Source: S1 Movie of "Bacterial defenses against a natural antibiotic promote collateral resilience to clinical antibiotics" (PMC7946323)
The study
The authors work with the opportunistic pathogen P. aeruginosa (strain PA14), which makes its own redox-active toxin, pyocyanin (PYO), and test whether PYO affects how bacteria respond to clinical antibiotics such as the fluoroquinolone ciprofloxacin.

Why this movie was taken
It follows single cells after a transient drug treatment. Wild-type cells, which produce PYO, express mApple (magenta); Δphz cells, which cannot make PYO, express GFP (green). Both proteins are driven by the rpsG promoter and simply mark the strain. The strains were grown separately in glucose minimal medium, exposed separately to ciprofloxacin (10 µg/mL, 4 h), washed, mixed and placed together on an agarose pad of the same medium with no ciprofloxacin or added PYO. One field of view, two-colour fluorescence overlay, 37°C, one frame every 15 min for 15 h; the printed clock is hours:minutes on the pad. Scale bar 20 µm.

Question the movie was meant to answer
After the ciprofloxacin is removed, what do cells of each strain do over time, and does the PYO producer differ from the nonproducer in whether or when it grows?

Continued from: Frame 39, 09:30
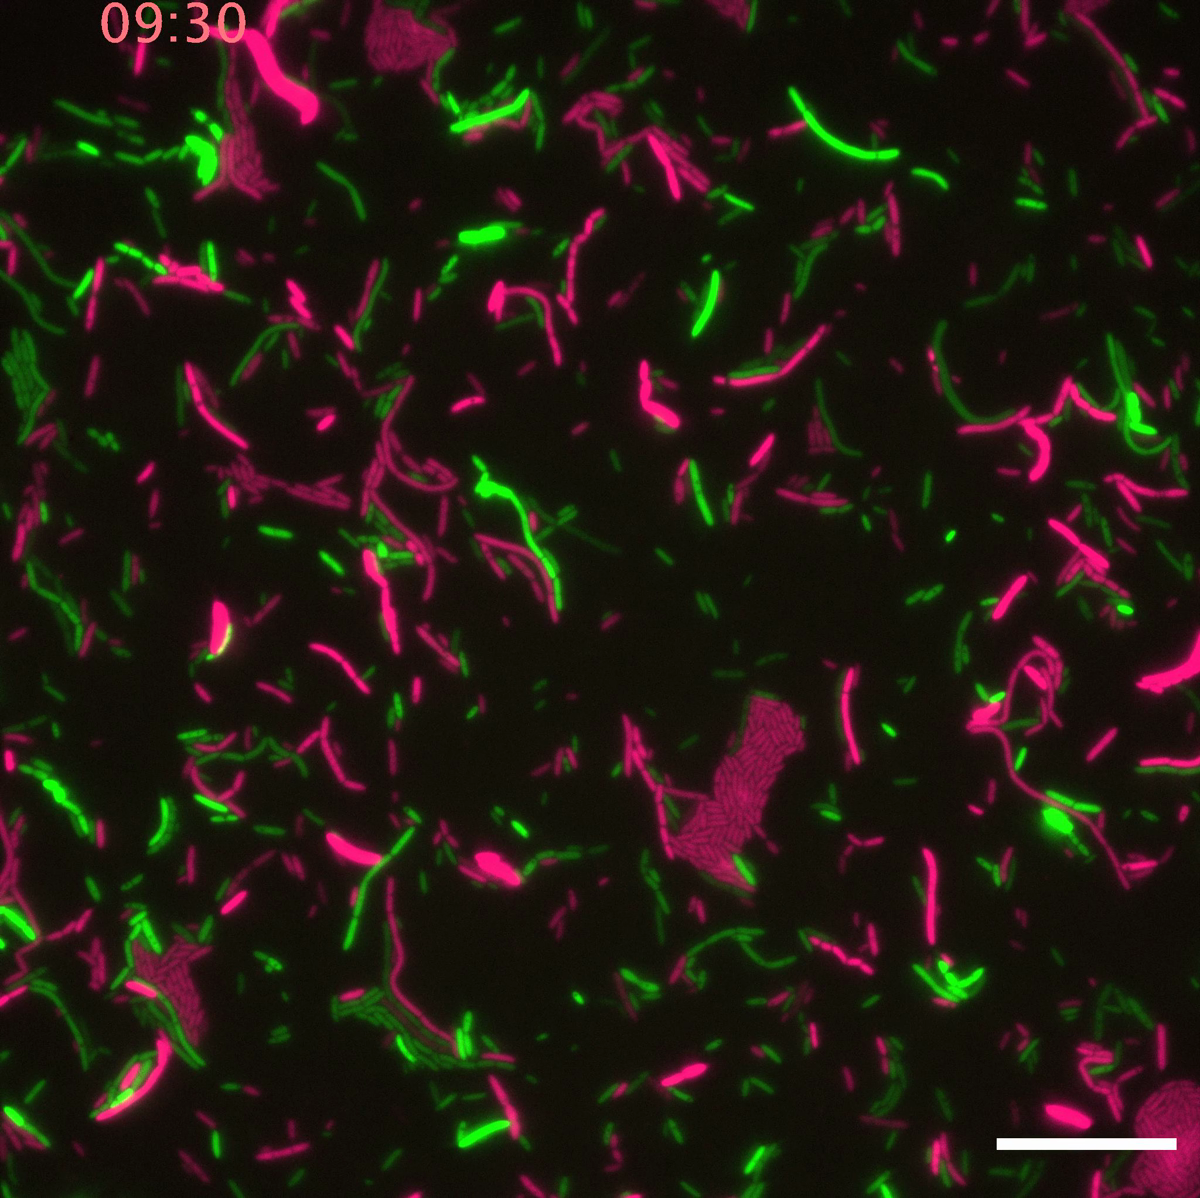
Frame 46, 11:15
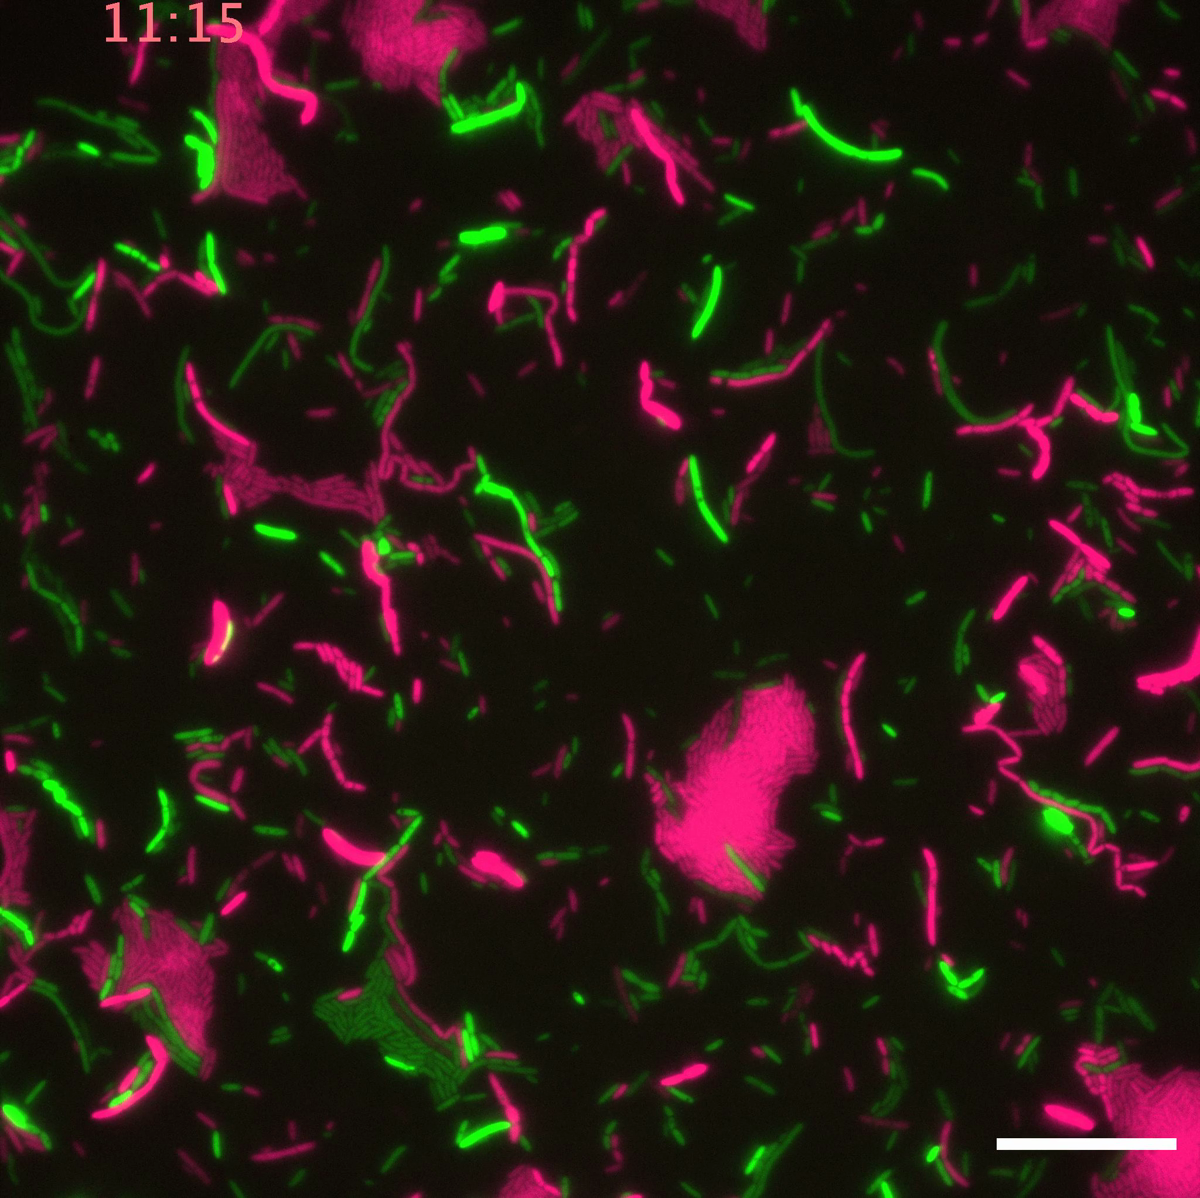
Recovery continues in both strains, but more wild-type founders have escaped arrest and their colonies are further along. The central wild-type colony grows about one-and-a-half-fold in area and thickens: mApple brightens first in its middle around 09:45, then spreads outward. That pattern fits growth pressure pushing crowded cells into a second layer, although more mApple per cell could contribute. Area therefore now underestimates its growth.

The Δphz raft in the lower part of the field roughly doubles into a clear colony, a sheet of short, GFP-dim rods. Once free of the division block, these nonproducers expand about as fast as the wild-type colony, so PYO status seems to matter less for growth after escape than for whether and when a cell escapes. About half of the long Δphz rods stacked at the left edge vanish by 10:00, so continued elongation still often ends in death.

Late wild-type founders continue to appear: a filament left of centre breaks into side-by-side segments, and other strands thicken into patches. Meanwhile, wild-type filaments beside the central colony disappear, probably by lysis. Many bright, wide cells of both strains barely change, so they remain arrested or dead.

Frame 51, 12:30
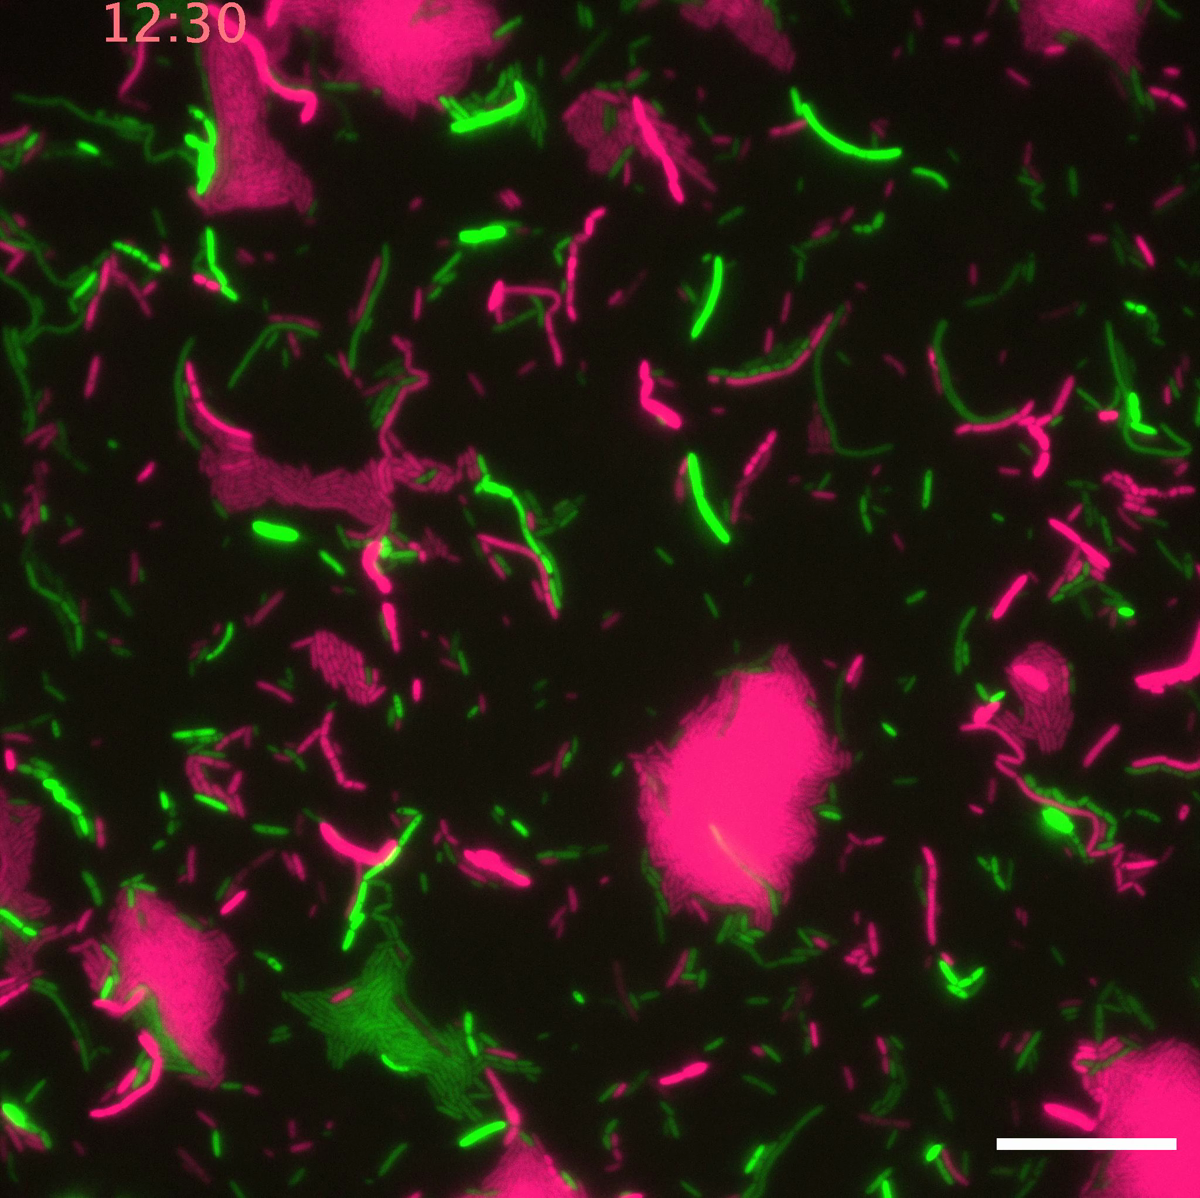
Recovered lineages now outgrow their single-layer sheets, while arrested neighbours still die. The central wild-type colony spreads to about one-and-a-half times its area, and its bright mApple region fills nearly the whole patch. The Δphz colony also brightens in GFP through its middle as it expands, so my layering explanation does not depend on one marker; shared *rpsG* promoter activity could still contribute.

Some filaments escape arrest late: the segmented wild-type filament left of centre becomes a compact raft of short rods. This spread in timing probably reflects how long each cell takes to repair its DNA. Below the central colony, a Δphz filament is bent and pushed aside by the advancing wild-type cells rather than founding a colony of its own.

Death is now partly caught in the act. A bright wild-type filament that has buckled into folds against the Δphz colony becomes a diffuse mApple cloud at 12:00 and is gone by 12:15, as expected when a cell bursts and spills its cytoplasm. Most of the wild-type filament beside the central colony vanishes between 11:30 and 11:45, and a swollen wild-type cell is gone by 12:00, leaving its Δphz neighbour; lysis is likely for these too. Wild-type colonies remain more numerous, but PYO producers clearly are not individually guaranteed survival.

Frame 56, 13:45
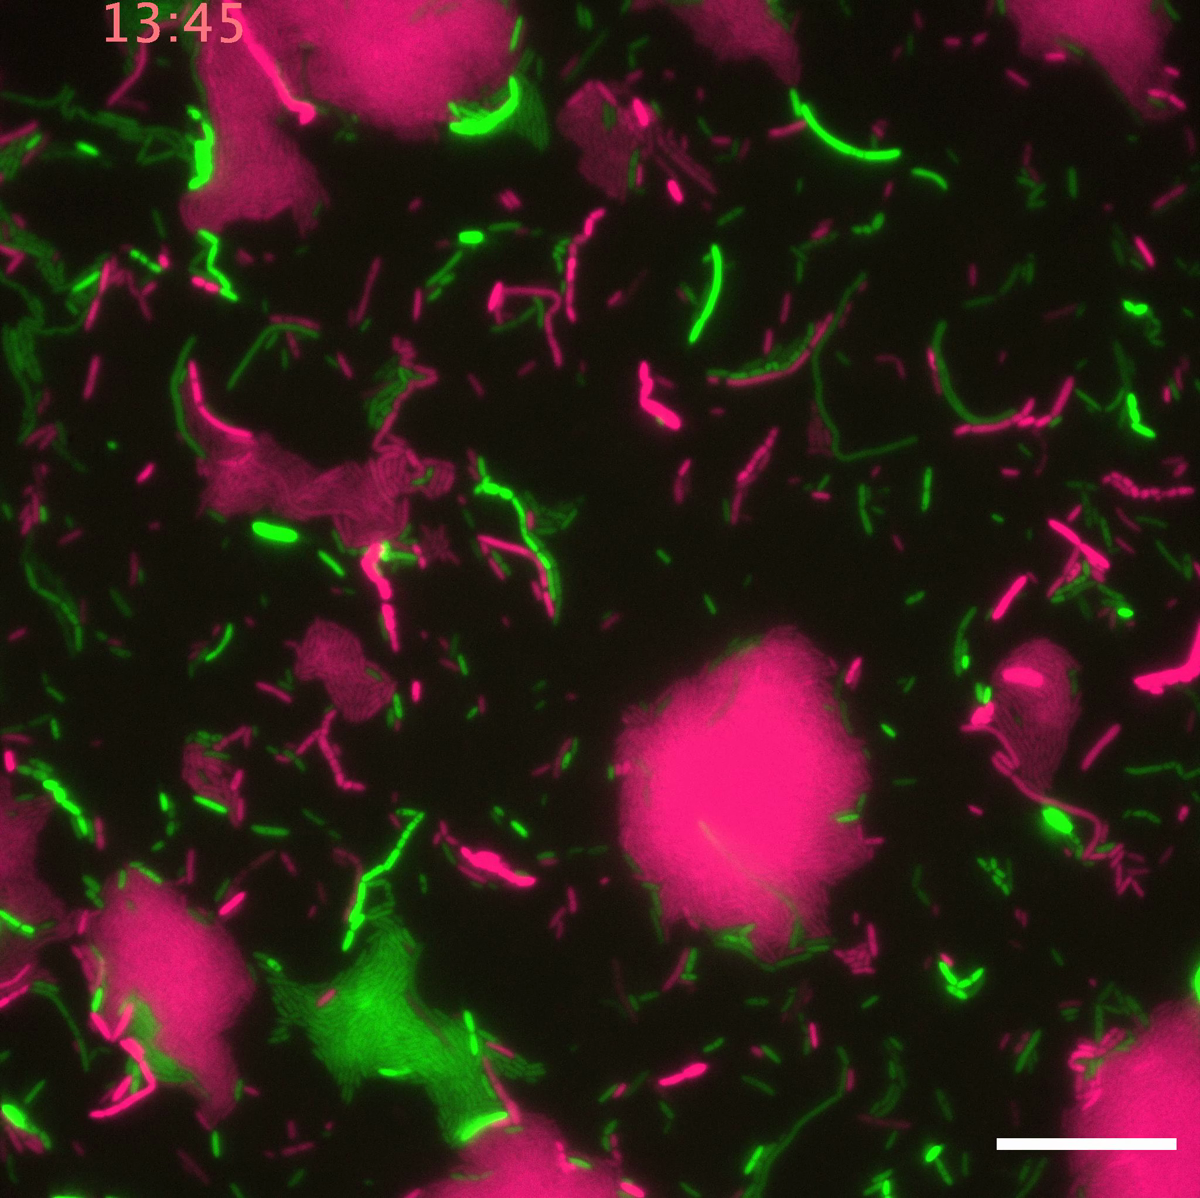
Recovered lineages keep turning nutrients into biomass, while unrecovered cells still die more than thirteen hours after the drug was removed. The central wild-type colony reaches about one-and-a-half times its earlier area. Younger wild-type colonies round up and begin to blur over in their middles, and two at the top now meet. In several wild-type colonies, mApple stops rising and begins to slip by about 13:30–13:45 although they still expand, so their marker no longer keeps pace with their growth. The main Δphz colony instead brightens toward its centre and presses against a wild-type colony. A smaller Δphz patch beside the top wild-type colony becomes more compact and is probably another recovering nonproducer.

A bright Δphz filament vanishes by 12:45 and a long wild-type one by 13:00, probably by lysis. Around 13:15–13:45, most of a Δphz chain disappears while the wild-type filament against it persists, so death depends strongly on each cell's own state. Probably unrepaired damage still triggers it.

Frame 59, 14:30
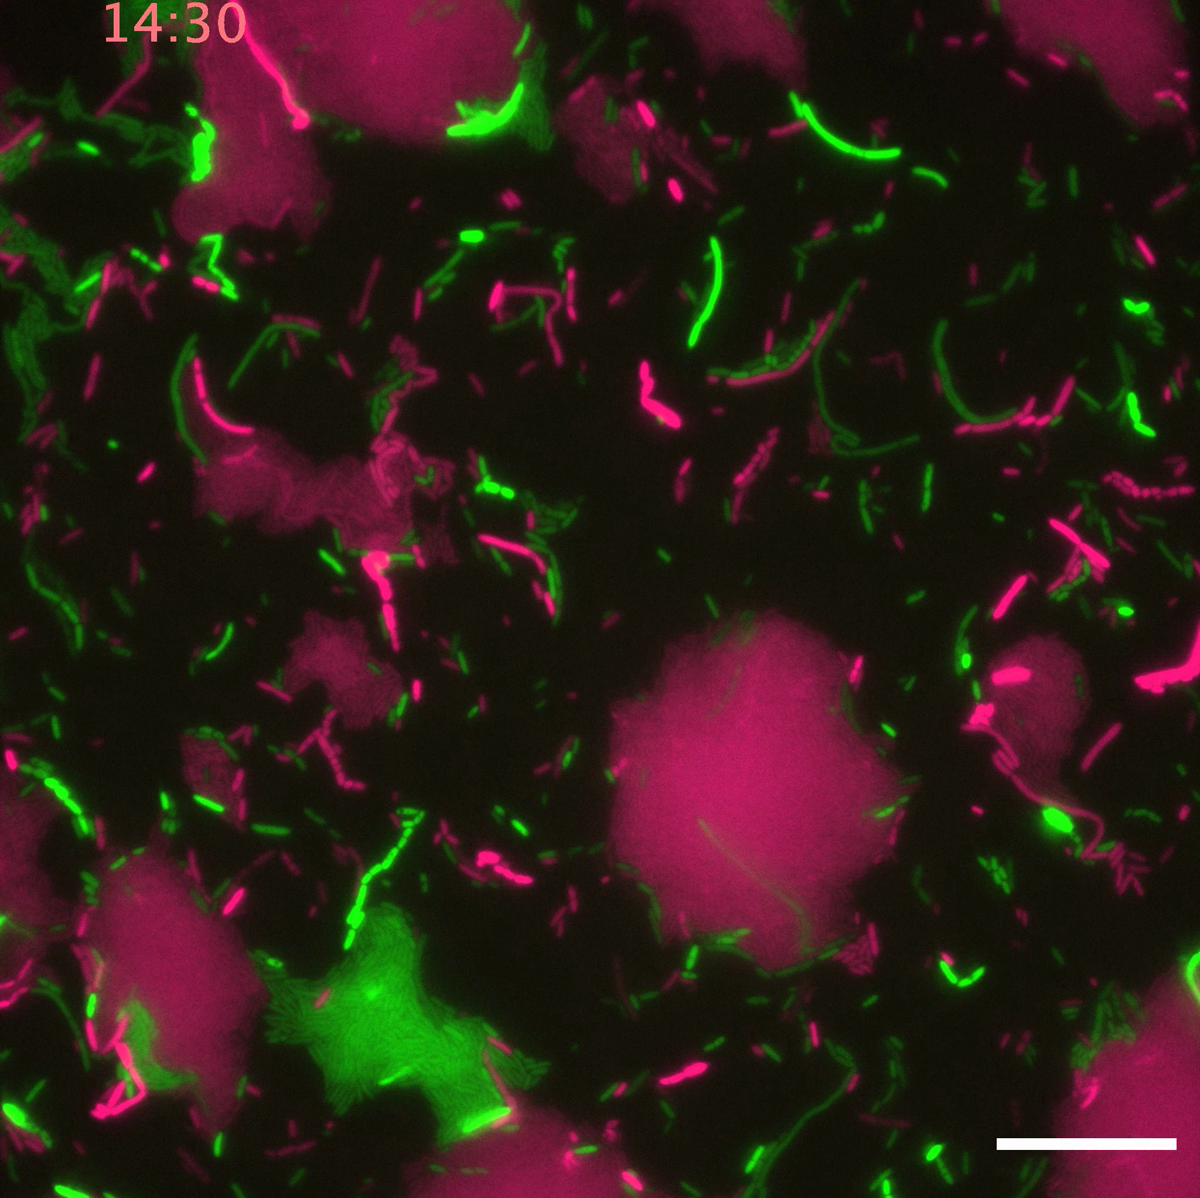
Recovered lineages are still expanding, but in wild-type colonies mApple now falls steeply. The central colony gains about 20% in area while its total mApple drops by at least a fifth, and smaller wild-type colonies dim too. The main Δphz colony stays GFP-bright and spreads, and most arrested wild-type cells keep their mApple, so uniform bleaching fits poorly. Dilution by growth cannot explain a falling total, so existing mApple must be going dark or being lost faster than new protein matures. Low oxygen in crowded colonies would slow new chromophores, but GFP needs oxygen as well, and thin wild-type rafts dim although the larger Δphz colony does not. Redox effects of PYO, a drop in cytoplasmic pH, or reduced *rpsG* activity with turnover are other possibilities, and defocus in thick colonies could contribute. Brightness is therefore not a simple measure of layering.

Some Δphz cells may be recovering late: a patch beside the lower-left wild-type colony enlarges, and strands at the left edge widen into side-by-side rods.

Death persists in both strains. A stout Δphz cell below the left-of-centre wild-type raft and most of a bright Δphz filament to its right vanish by 14:00, and part of a wild-type chain by 14:15, probably by lysis.

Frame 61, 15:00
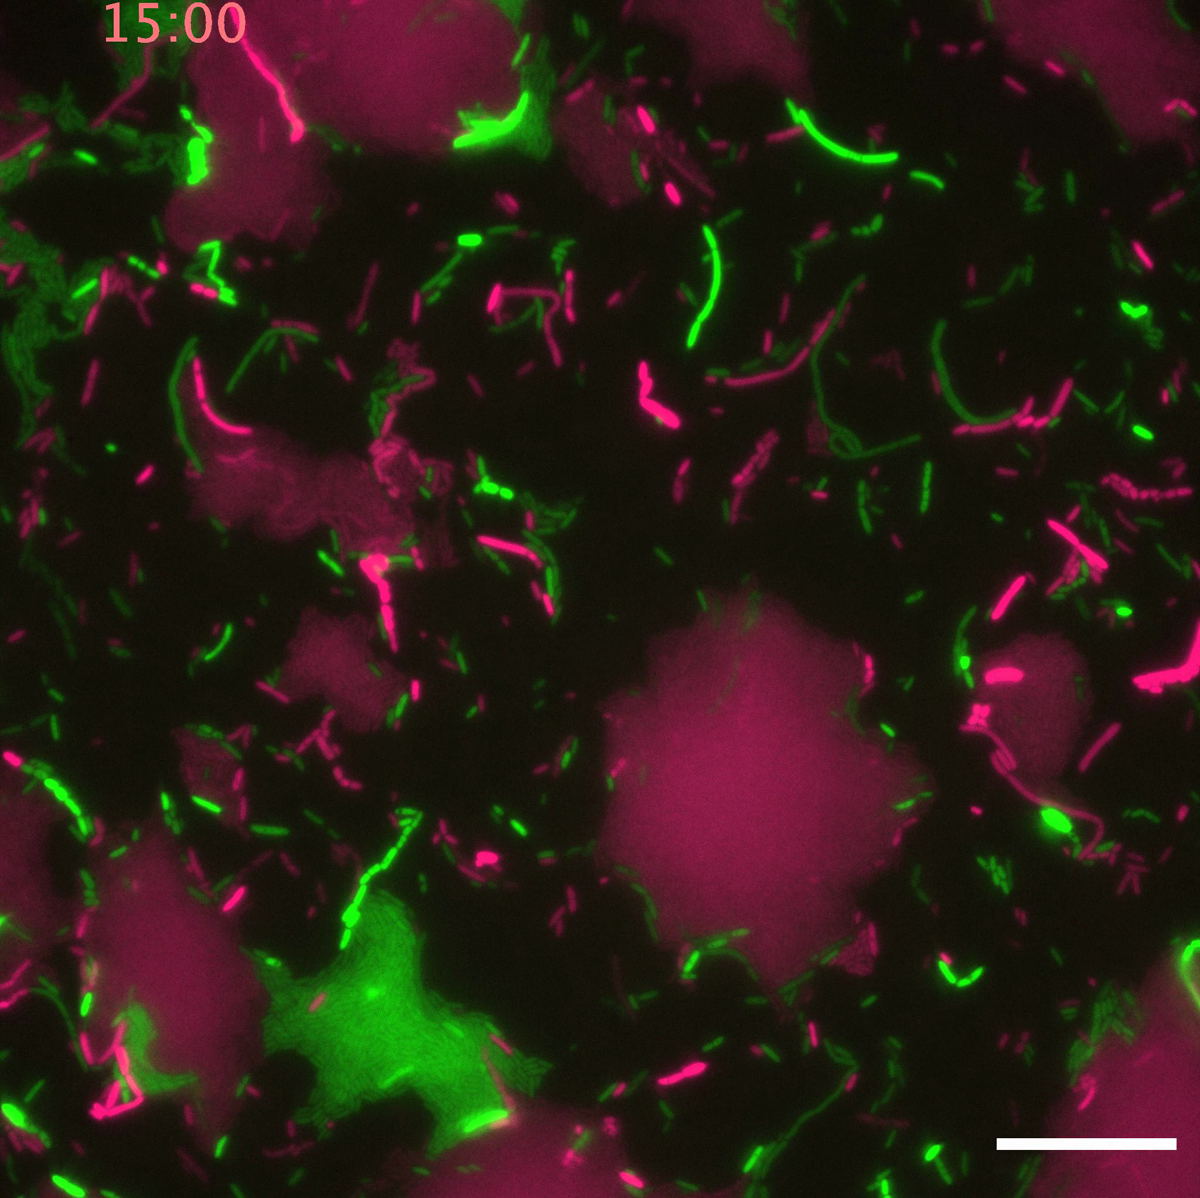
Recovery and delayed death still run side by side at the end of the movie, fifteen hours after the cells were placed on drug-free agarose. The central wild-type colony gains only about 10% more area and keeps dimming, its total mApple falling by nearly a fifth more, while several smaller wild-type rafts dim but barely spread. Dimming in these thin rafts means defocus in thick colonies cannot be the whole cause. The main Δphz colony spreads by a similar 10% and stays GFP-bright, and the Δphz strands at the left edge fill in to broad sheets of short rods, a late recovery.

Losses fall on both strains: a Δphz filament lying across the central colony vanishes by 14:45, a left-hand Δphz chain fades mostly away, and by 15:00 Δphz cells beside a surviving wild-type filament and most of a bright wild-type chain are gone. Lysis is likely.

Overall, most cells of both strains died or stayed arrested. PYO producers founded clearly more, and generally earlier, colonies here, while Δphz recovery was rarer. That fits PYO-induced efflux before and during treatment, but this one field does not show the pump acting.

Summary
Ciprofloxacin traps gyrase and topoisomerase IV on cut DNA, and each cell's fate after removal probably depends on repairing those breaks. At 00:00 both strains are short rods. By 02:00 most have resumed growth, and by 03:30 some are filaments, consistent with SOS inhibitors blocking septation. Death begins around 03:00 and is fastest between about 04:30 and 05:30. By 05:30 well over a third of cells have vanished, most likely by lysis, perhaps driven by pyocin or prophage genes. A few wild-type filaments then resume septation: one becomes a colony of short rods by 07:30 and grows two-and-a-half- to threefold in area by 09:30. One Δphz filament starts dividing around 08:15 and is a raft of short rods by 09:30, and founders of both strains continue to emerge late. Crowded colonies thicken, then wild-type colonies lose mApple signal from about 13:30. Arrested cells keep disappearing until 15:00. The population therefore splits into a few repaired, exponentially growing lineages and a majority that die or stay arrested. PYO may shift this split by inducing MexGHI-OpmD before treatment.

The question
Partly answered. From about 1,400 cells each, both strains first elongate, then mostly die or stay arrested, with no difference through 05:30: each loses about 40% of its cells between 03:30 and 05:30. Recovery differs. Several wild-type colonies are evident at 07:30, whereas the first Δphz raft of short rods is clear only by 09:30. From 11:15 to 13:45 that Δphz colony expands two- to threefold, much like the central wild-type one (about two-and-a-half-fold), so the difference lies in how many cells escape arrest and when rather than in growth afterwards. By 13:45–15:00 roughly a dozen wild-type colonies stand against one large Δphz colony and several small patches. PYO producers thus recover more often and generally earlier, but most still fail. This is one field with few founders. It lacks swapped markers, untreated cells or Δphz given PYO, so it cannot prove that PYO or efflux is the cause.

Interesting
First, wild-type colonies lose mApple between about 13:30 and 15:00, while the main Δphz colony stays GFP-bright and most arrested wild-type cells keep their mApple. The central colony's total signal falls by about a third while it still expands, so dilution alone cannot explain it. PYO redox effects, falling pH, or loss of mApple without replacement could; low oxygen alone fits less well, because thin wild-type rafts dim too. The dimming is clear, the cause is not. Swapping markers, reoxygenating colonies and adding PYO would separate these.

Second, touching cells die hours apart, some after more than 13 hours (a Δphz chain vanishes beside a surviving wild-type filament by 13:45). One wild-type rod rounds into a sphere at 05:30 before vanishing, and a folded wild-type filament becomes a diffuse mApple cloud at 12:00, which makes lysis likely. In other work, ciprofloxacin induces such round, bursting cells through RecA and the pyocin endolysin [PMC4834629]. I am fairly confident of lysis, not of its cause here; test pyocin-endolysin mutants with an SOS reporter and an extracellular-DNA dye.

Third, scattered cells of both strains brighten severalfold, mostly over half an hour to two hours, and then stay bright for hours or vanish. About half of the brightest Δphz cells at 03:30 are gone by 06:00, much like the population, so brightness is not a reliable sign of death. Marker building up faster than growth dilutes it would explain this; a change in cytoplasmic pH or envelope integrity could contribute. I am confident of the event, unsure of its meaning; pH and membrane-potential sensors plus propidium iodide could test it.

